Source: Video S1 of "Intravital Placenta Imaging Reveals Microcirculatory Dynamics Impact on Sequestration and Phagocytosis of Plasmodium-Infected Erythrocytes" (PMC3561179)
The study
The authors surgically expose a placenta, still attached to the uterus, in living, anaesthetised pregnant mice and film it by two-photon microscopy, to study maternal blood, malaria-infected erythrocytes and fetal-derived tissue in the labyrinth, the inner region where maternal and fetal circulations lie close together.

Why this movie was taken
It is the low-magnification overview of an infected placenta. A BALB/c female mated to a CFP-expressing C57Bl/6 male was infected with GFP-expressing Plasmodium berghei ANKA on gestational day 13 and imaged on day 18. Blue: CFP, fetal-derived placental tissue (fetal erythrocytes are CFP-negative). Green: GFP, infected erythrocytes. Red: Dextran-Rhodamine, injected intravenously just before imaging to label maternal blood fluid; blood cells are not labelled by it. Single panel, single focal plane, 20X objective; methods give 1.8 s per frame. Printed clock 0.00 to 2.97 min; playback stated as 5 frames/s. Scale bar 100 µm.

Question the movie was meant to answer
How does maternal blood move through the different parts of the labyrinth of an infected placenta?

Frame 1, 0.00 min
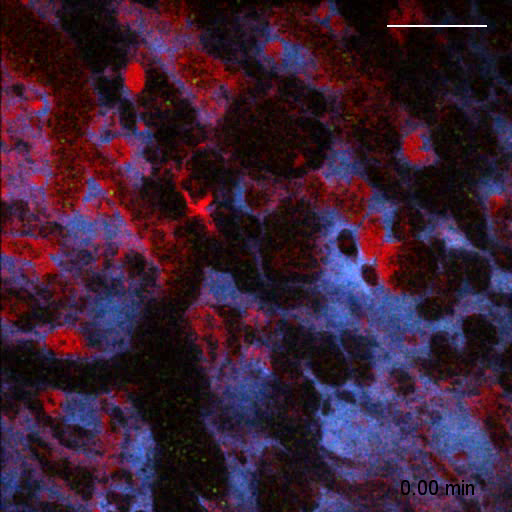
The labyrinth is the placenta's exchange tissue, where maternal blood percolates through sinusoids lined by fetal trophoblast rather than maternal endothelium. Fetal capillaries run just behind that lining, so gases and nutrients cross a thin trophoblast-endothelial barrier. In mice, maternal arterial blood is normally carried to the fetal side and drains back through the sinusoids. Here, five days after infection, the movie tests whether that flow is uniform, and where parasitised erythrocytes travel or linger.

CFP marks the fetal-derived walls and septa, which enclose spaces from narrow gaps to channels roughly 50 µm or more across. Dextran, marking maternal plasma, is very unevenly distributed: concentrated in some small pockets, diluted among unlabelled cells in a branching channel, and almost absent from the broad trunk below it. Since the tracer was injected just before imaging, the dark spaces could be maternal blood it has not yet reached, sinusoids packed with erythrocytes, or fetal vessels, whose erythrocytes lack CFP. Sparse GFP points within several channels, including that dark trunk, are probably infected erythrocytes; if so, the trunk carries maternal blood despite its lack of tracer. One still frame cannot separate fast, slow and stalled blood; changes in dextran and the movement of cells will have to.

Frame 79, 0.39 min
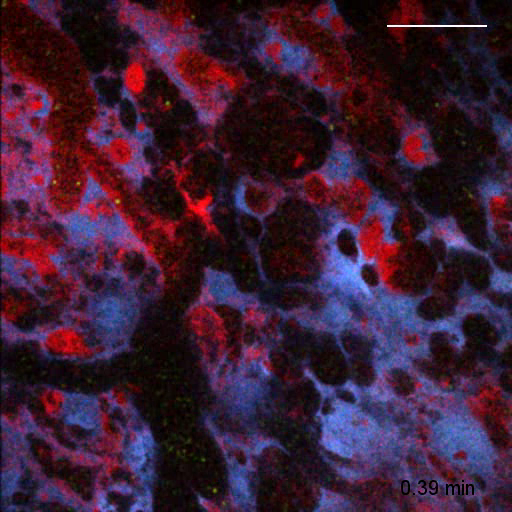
Maternal blood is moving at very different speeds in neighbouring parts of the labyrinth. In the wide dextran-containing channel, GFP-positive erythrocytes are replaced by others at new positions, and the pattern of plasma and unlabelled cells is renewed from one 1.8 s sample to the next, so blood there passes too fast to follow. In its narrower side branch, one infected cell holds still for about 7 s, then creeps along the wall, gaining about 10 µm in 23 s, roughly 0.5 µm/s. The mottled dextran around it shifts by the same steps, so the whole column of blood is slow; trophoblast adhesion is not needed to explain this cell. Another infected cell in an adjacent dark space stays put, consistent with stalled blood, attachment or uptake by a phagocyte.

Dextran barely redistributes: bright pockets stay bright and the trunk stays dark. Poor mixing or local stasis may keep some spaces separate. The trunk's faint GFP specks keep their arrangement, so its contents in this plane hardly move, although the specks are too dim to be sure that they are infected erythrocytes.

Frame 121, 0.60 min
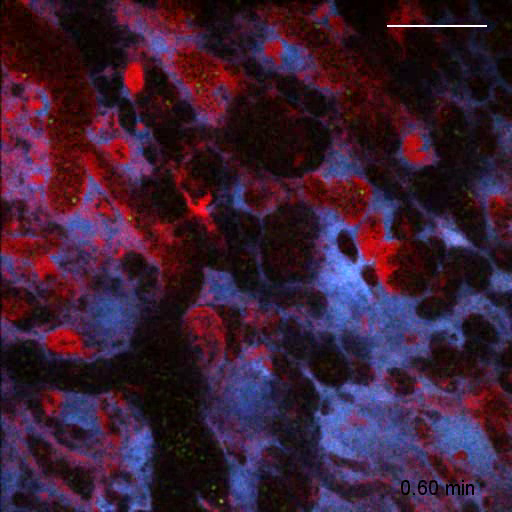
Maternal blood keeps its patchwork of flow. In the wide dextran-filled channel, infected cells still change position between frames. In its side branch, the same infected cell glides about 20 µm farther along the wall in 12.6 s, or 1.6 µm/s, several times its earlier rate and close to 3 µm/s at its fastest. The plasma and unlabelled cells beside it speed up with it, so the branch's blood column is accelerating as a whole, probably because the pressure difference along it has risen; this is not one cell letting go of trophoblast. Several infected cells now appear in another dextran-containing sinusoid, so it also probably carries passing blood.

The infected cell in the dark space has not moved, and two GFP points about 15 µm apart near the trunk's lower wall hold their places among specks that also stay fixed. Local stasis, attachment or phagocyte uptake could each hold them. Dextran still forms a sharp crescent beside a rounded dark space, suggesting poor mixing there or a hidden boundary. Altered septa at the end probably reflect a slight focal shift, not remodelling: the deeper of the fixed points brightens while the other dims.

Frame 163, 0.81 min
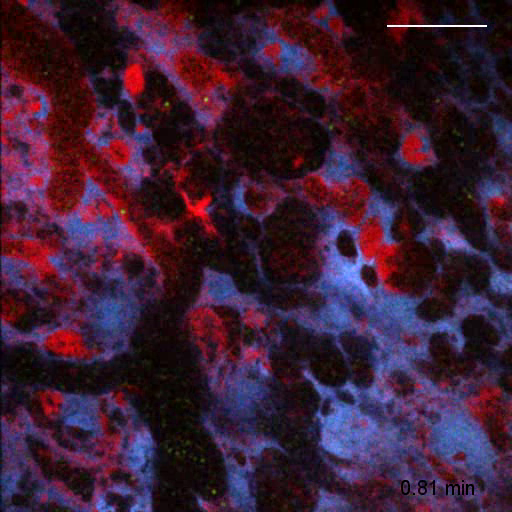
Maternal blood in the side branch runs backward. The infected cell followed so far advances another 3 µm, then the cell and the mottled dextran around it slide about 12 µm back, away from the trunk, in 7 s, at up to 2.8 µm/s, and come to rest. A reversal shared by cell and plasma means that the pressure difference along this branch briefly changed sign, which is possible only where the net drive is weak. The tissue is moving at the same time: fixed infected cells dim together, though they shift sideways by only about 2 µm. Breathing or a uterine contraction may therefore have squeezed plasma back, but the frames do not measure pressure.

In the wide channel, different infected cells keep replacing one another. In the neighbouring dextran-filled sinusoid, one infected cell appears where several had been scattered, consistent with continued passage.

The infected cells in the dark space and at the trunk's lower wall remain fixed. Dextran still fades where the side branch meets the trunk, and the crescent persists, so any exchange with these spaces is too slow to show. Dark spaces that change among the CFP-positive septa probably reflect tissue motion through focus, not sinusoids dilating.

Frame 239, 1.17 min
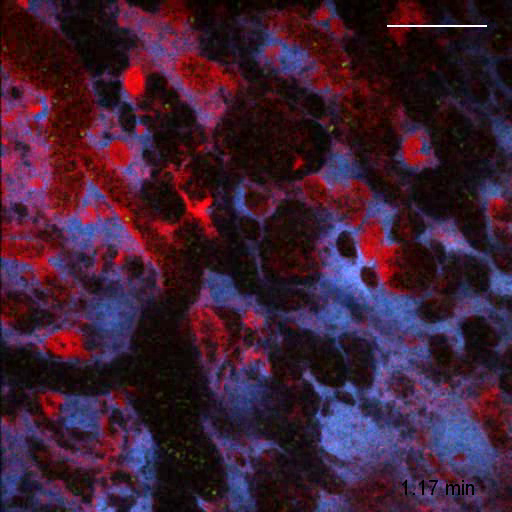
Maternal blood in the narrow side branch moves forward again but soon slows, while the wide channel feeding into it still flows. The infected cell advances about 5 µm toward the trunk in the first 7 s, most of it in a single 1.8 s step, then creeps only 2–3 µm in the remaining 14 s. It is the same cell that slid back earlier, and the dextran pattern beside it takes the same step and pause. Stopping and starting therefore belongs to the blood column, as expected where driving pressure is weak and plasma can stall or slosh, rather than to this cell catching on trophoblast.

In the wide channel, different infected cells keep appearing from sample to sample. Some briefly enter its rounded lobe, where the blood pattern is also renewed, so that lobe is probably not a dead end but continues outside the focal plane. A cell also turns up in the neighbouring dextran-containing sinusoid.

The infected cells in the dark space and at the trunk's lower wall remain fixed. Faint GFP specks in the lower trunk keep their positions relative to one another, so its contents are essentially stalled. Dextran still does not fill the trunk.

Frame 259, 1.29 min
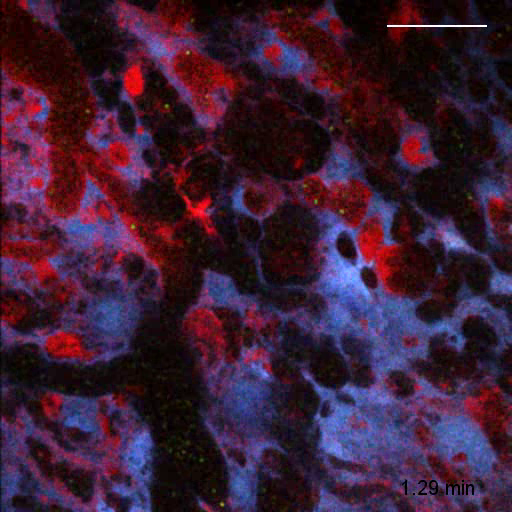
Maternal blood in the side branch surges forward after its pause. The infected cell creeps about 2 µm in 3.6 s, then advances about 7 µm in the next two samples, at 2 µm/s, and the dextran pattern beside it moves the same distance. The septa change appearance in the same samples, so tissue motion and the surge of plasma coincide, as they did when this branch ran backward. Movement of the placenta, from breathing or uterine contraction, may be pushing blood to and fro here, although one coincidence more is not proof.

The infected cells at the trunk's lower wall do not move. Two lie about 15 µm apart, and as the plane shifts one dims while the other brightens, so both remain stationary, consistent with attachment or stasis. The cell in the dark space also stays fixed.

Elsewhere, maternal blood keeps passing. Infected cells appear late in the interval, and at changing positions, in the dextran-rich sinusoids between the septa above the crescent, and others come and go in the wide channel and its lobe. Dextran still does not fill the trunk, so the surge does not clear it.

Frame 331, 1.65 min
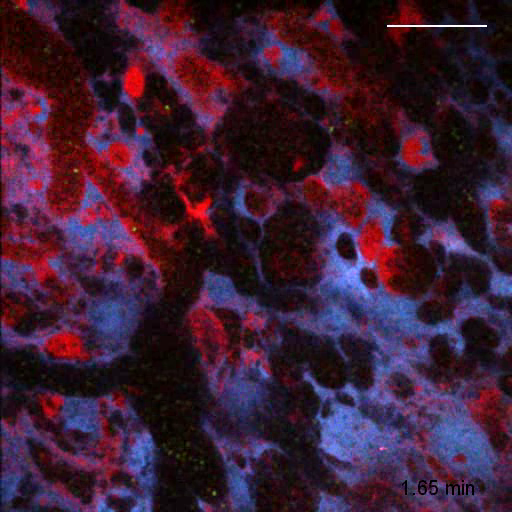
Maternal blood in the side branch goes almost nowhere, while nearby sinusoids keep flowing. The infected cell creeps about 6 µm toward the trunk, slides back about 3 µm, and ends only 2–3 µm from where it began 21 s earlier. Such to-and-fro drift fits a driving pressure too low and unsteady to keep this column of blood moving.

Blood in the dextran-filled sinusoid beyond the tip of the wide channel's lobe is faster. Around 1.4 min, one infected cell can be followed through it for four samples, covering about 28 µm in 5.4 s, or 5 µm/s, steadily away from the side branch. It crosses without pausing, so this cell shows no sign of holding to the trophoblast lining.

The infected cells in the dark space and at the trunk's lower wall stay fixed as the focal plane settles back. Infected cells still come and go in the sinusoids above the crescent and in the wide channel and its lobe, consistent with continued passage. Dextran still neither fills the trunk nor clears from the bright pockets. Dark spaces between CFP-positive septa change back and forth, which again suggests tissue motion through focus.

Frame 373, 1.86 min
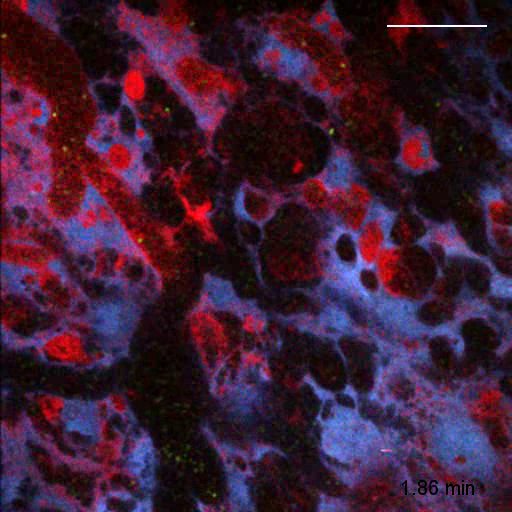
Maternal blood in the side branch repeats its stop-and-go behaviour. The infected cell moves less than 3 µm for about 9 s, extending its pause to roughly 30 s, then jumps about 7 µm toward the trunk in a single 1.8 s step and 2 µm in the next, reaching nearly 4 µm/s. Dextran and unlabelled cells beside it jump by the same 6–7 µm, so the whole column lurched; the cell was not simply released from trophoblast. Neighbouring septa, the infected cell in the dark space and the GFP points at the trunk wall shift only 2–3 µm, and the focal plane holds, so visible tissue motion does not explain this lurch as it might the earlier ones. The cause is probably a local pressure change, such as an obstruction clearing or blood being diverted outside the plane.

In the wide channel, infected cells change position at every sample, including at the lobe's tip. Others appear in two nearby dextran-containing sinusoids, so flow continues there. Another infected cell stays fixed at the septum beside the largest rounded dark space, consistent with attachment or stasis. Dextran still does not fill the trunk.

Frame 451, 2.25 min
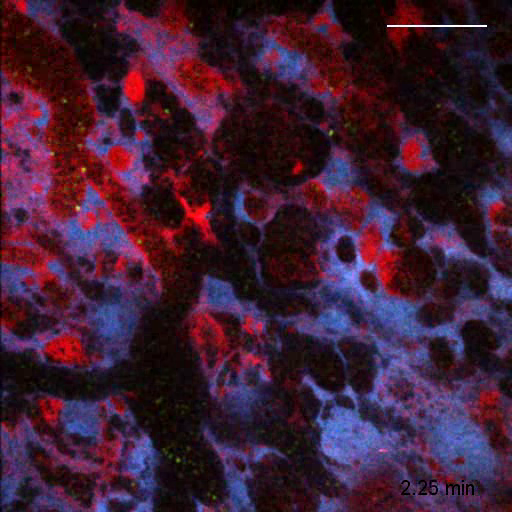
Maternal blood in the side branch makes no net progress, but it does not lie quite still. The infected cell stays within about 2 µm of its position for most of the 23 s, except for an excursion near 2.15 min, when it swings about 4 µm toward the trunk and returns within two or three samples, and the dextran pattern swings with it. A column that rocks without advancing suggests high downstream resistance with small pressure swings behind it. Meanwhile, infected cells keep changing position in the wide channel. One arrives at the branch mouth near 2.19 min and stays there to the end of the interval, as expected if little blood is entering the branch.

The infected cells in the dark space, at the septum beside the large rounded space and at the trunk wall also stay put. Above the crescent, infected cells appear early and then vanish, so intermittent passage probably continues.

The unmoving dextran boundary at the trunk is informative. In free plasma, a dextran of commonly used size would diffuse tens of micrometres over two minutes. Tightly packed blood cells probably hinder it, although tracer-free blood arriving from elsewhere could also wash it away.

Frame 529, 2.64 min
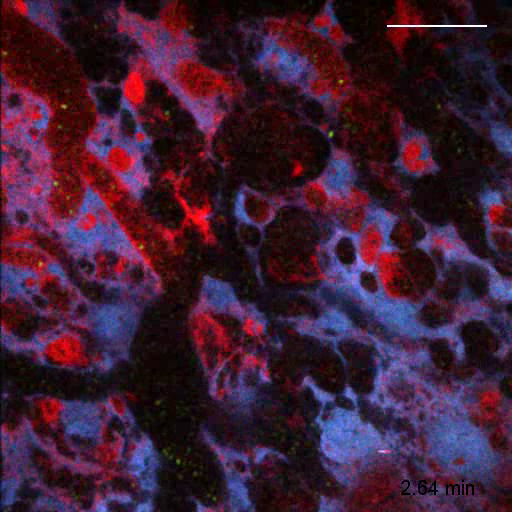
Maternal blood in the dextran-filled sinusoid beyond the wide channel's lobe now reveals its speed and direction. One infected cell covers about 42 µm in 5.4 s, and another follows with about 24 µm in 3.6 s, so blood there moves at roughly 7–8 µm/s, away from the side branch, the same direction seen there earlier. That is about ten times faster than the side branch's average, although both are well filled with tracer, so good filling alone does not report brisk perfusion.

The side-branch cell creeps about 9 µm toward the trunk until 2.49 min, then slides about 5 µm back, leaving a net gain of only 4 µm, under 0.2 µm/s. The infected cell at the branch mouth holds its place until 2.52 min and is then gone, a stay of about 20 s. It lingers where fast and slow blood meet, so it could have been caught in a slow eddy or briefly held at the wall.

Infected cells still change position in the wide channel, while those in the dark space, at the septum and at the lower trunk wall stay put. Dextran still does not fill the trunk, consistent with stalled, tightly packed blood there.

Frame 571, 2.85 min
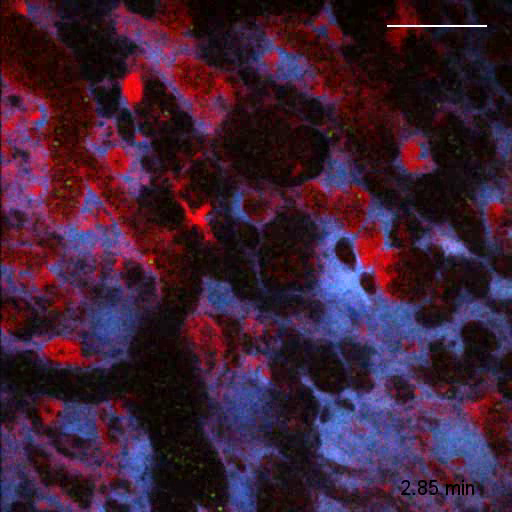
Maternal blood in the side branch gives its largest surge. The infected cell barely moves for about 9 s, then advances about 14 µm toward the trunk in 3.6 s, reaching nearly 5 µm/s. It is seen partway in the intermediate sample, and the dextran pattern moves with it, so this is one cell carried by the whole blood column. CFP-positive septa change abruptly across the field at the same time, probably from breathing or uterine contraction shifting the imaged plane. Surge and tissue motion have coincided before, so compression of the tissue may be driving part of the flow here.

In the wide channel, infected cells still turn over between samples. In the sinusoid beyond its lobe, infected cells cross again, away from the side branch, at about 6–7 µm/s.

The shift also helps to read the trunk. Of the two fixed GFP points at its lower wall, the fainter one brightens as the plane changes, so stationary cells lie at more than one depth. The trunk remains dextran-poor and the crescent persists in the shifted plane, so both probably extend in depth. Infected cells in the dark space and at the septum still hold their places, consistent with stasis, attachment or uptake by phagocytes.

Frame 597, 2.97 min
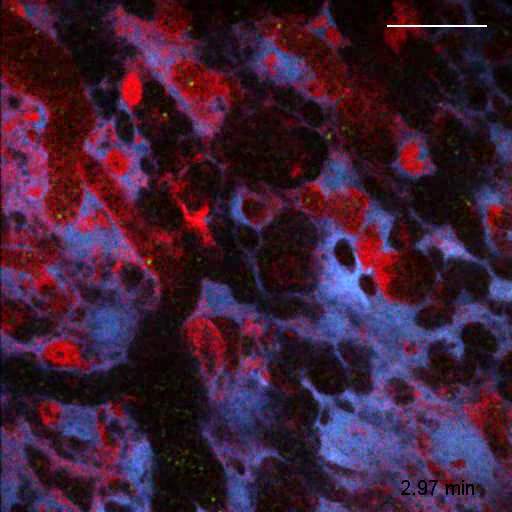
Maternal blood ends the movie still divided into fast, slow and apparently stalled compartments. In the wide channel, infected cells change position between samples, and some still reach the lobe. In the dextran-filled sinusoid above the crescent, a GFP point shifts about 10 µm over 3.6 s, nearly 3 µm/s, fading as it goes; the dextran pattern around it is largely replaced between samples, so this is probably a cell in slow flow at the edge or a succession of cells. It is then lost, and a GFP point appears over 40 µm away, more likely another cell.

In the side branch, the infected cell coasts about 3 µm farther, then slides back about 4 µm as the tissue settles, another small slosh. Infected cells in the dark space and at the septum remain fixed. Of the two fixed points at the trunk wall, the one that had brightened fades again as the plane returns.

Over three minutes the dextran-poor trunk never fills, so no stalled region visibly reopened. The movie shows uneven perfusion. The side-branch cell moved with its blood, but for the cells that never moved, adhesion, packed erythrocytes and phagocyte uptake cannot be separated.

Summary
In the mouse labyrinth, maternal blood percolates through trophoblast-lined sinusoids, where local pressure and resistance set its speed. Throughout the movie (0.00–2.97 min), the wide dextran-containing channel renewed its infected cells and plasma pattern between samples, so blood there passes too fast for 1.8 s frames. A sinusoid beyond its lobe carried infected cells at about 5–8 µm/s (near 1.4, 2.5 and 2.7 min). In the side branch, one infected cell, visible in every sample, gained about 73 µm toward the trunk, or 0.4 µm/s, in pauses (longest about 1.3–1.8 min), lurches (0.5–0.6, 1.83 and 2.82–2.85 min) and a 12 µm reversal (0.63–0.75 min). Dextran and unlabelled cells beside it made the same steps, so the whole blood column stopped, surged and ran back. Infected cells in a dark space, at a septum and at the trunk wall, and the trunk's faint GFP specks, moved only with the tissue. The dextran-poor trunk and the crescent persisted, so no blocked space visibly reopened.

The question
Largely answered within this plane. Maternal blood is fast in the wide channel, moderate in a nearby sinusoid, slow, intermittent and even reversing in the side branch, and apparently stalled in some spaces, all within a few hundred micrometres. The fixed cells and side-branch advance show best when 0.00, 0.63, 0.81, 1.65, 2.25 and 2.97 min are compared; passage in the wide channel shows in successive samples. The movie cannot measure the fast speed, establish direction across the labyrinth, or prove that the trunk is maternal. In this infection model, histology found parasites in maternal but not fetal blood (PMC2229663), so the trunk is maternal if its specks are infected cells. This movie cannot say that infection causes the unevenness: in the study's movie of an uninfected placenta, nearly still dextran-filled spaces also lie beside spaces renewed every sample.

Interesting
1. The side branch loses dextran as it opens toward the trunk, and that boundary hardly moves although the branch's blood advanced about 70 µm. The branch probably drains out of the plane near the junction, while packed, stalled erythrocytes keep plasma out of the trunk. High confidence in the boundary, low in its cause. Image in depth, label maternal erythrocytes, and label fetal blood separately to identify the trunk.

2. The side-branch blood surges and reverses as a column, and its reversal and two of its surges (near 1.28 and 2.85 min) coincide with tissue motion; the lurch at 1.83 min does not. Breathing or uterine contraction may move blood where the arterial drive is weak. High confidence that cell and blood move together, low to moderate in the cause. Record breathing and uterine pressure while imaging, and relax the uterus: the coincident surges should shrink.

3. A star-shaped dextran-rich body and small rounded deposits among CFP-positive tissue stay bright throughout. They could be trapped plasma, or dextran taken up by maternal macrophages or fetal trophoblast. Low confidence. Photobleach them to test exchange, and stain for macrophage, trophoblast and lysosome markers.

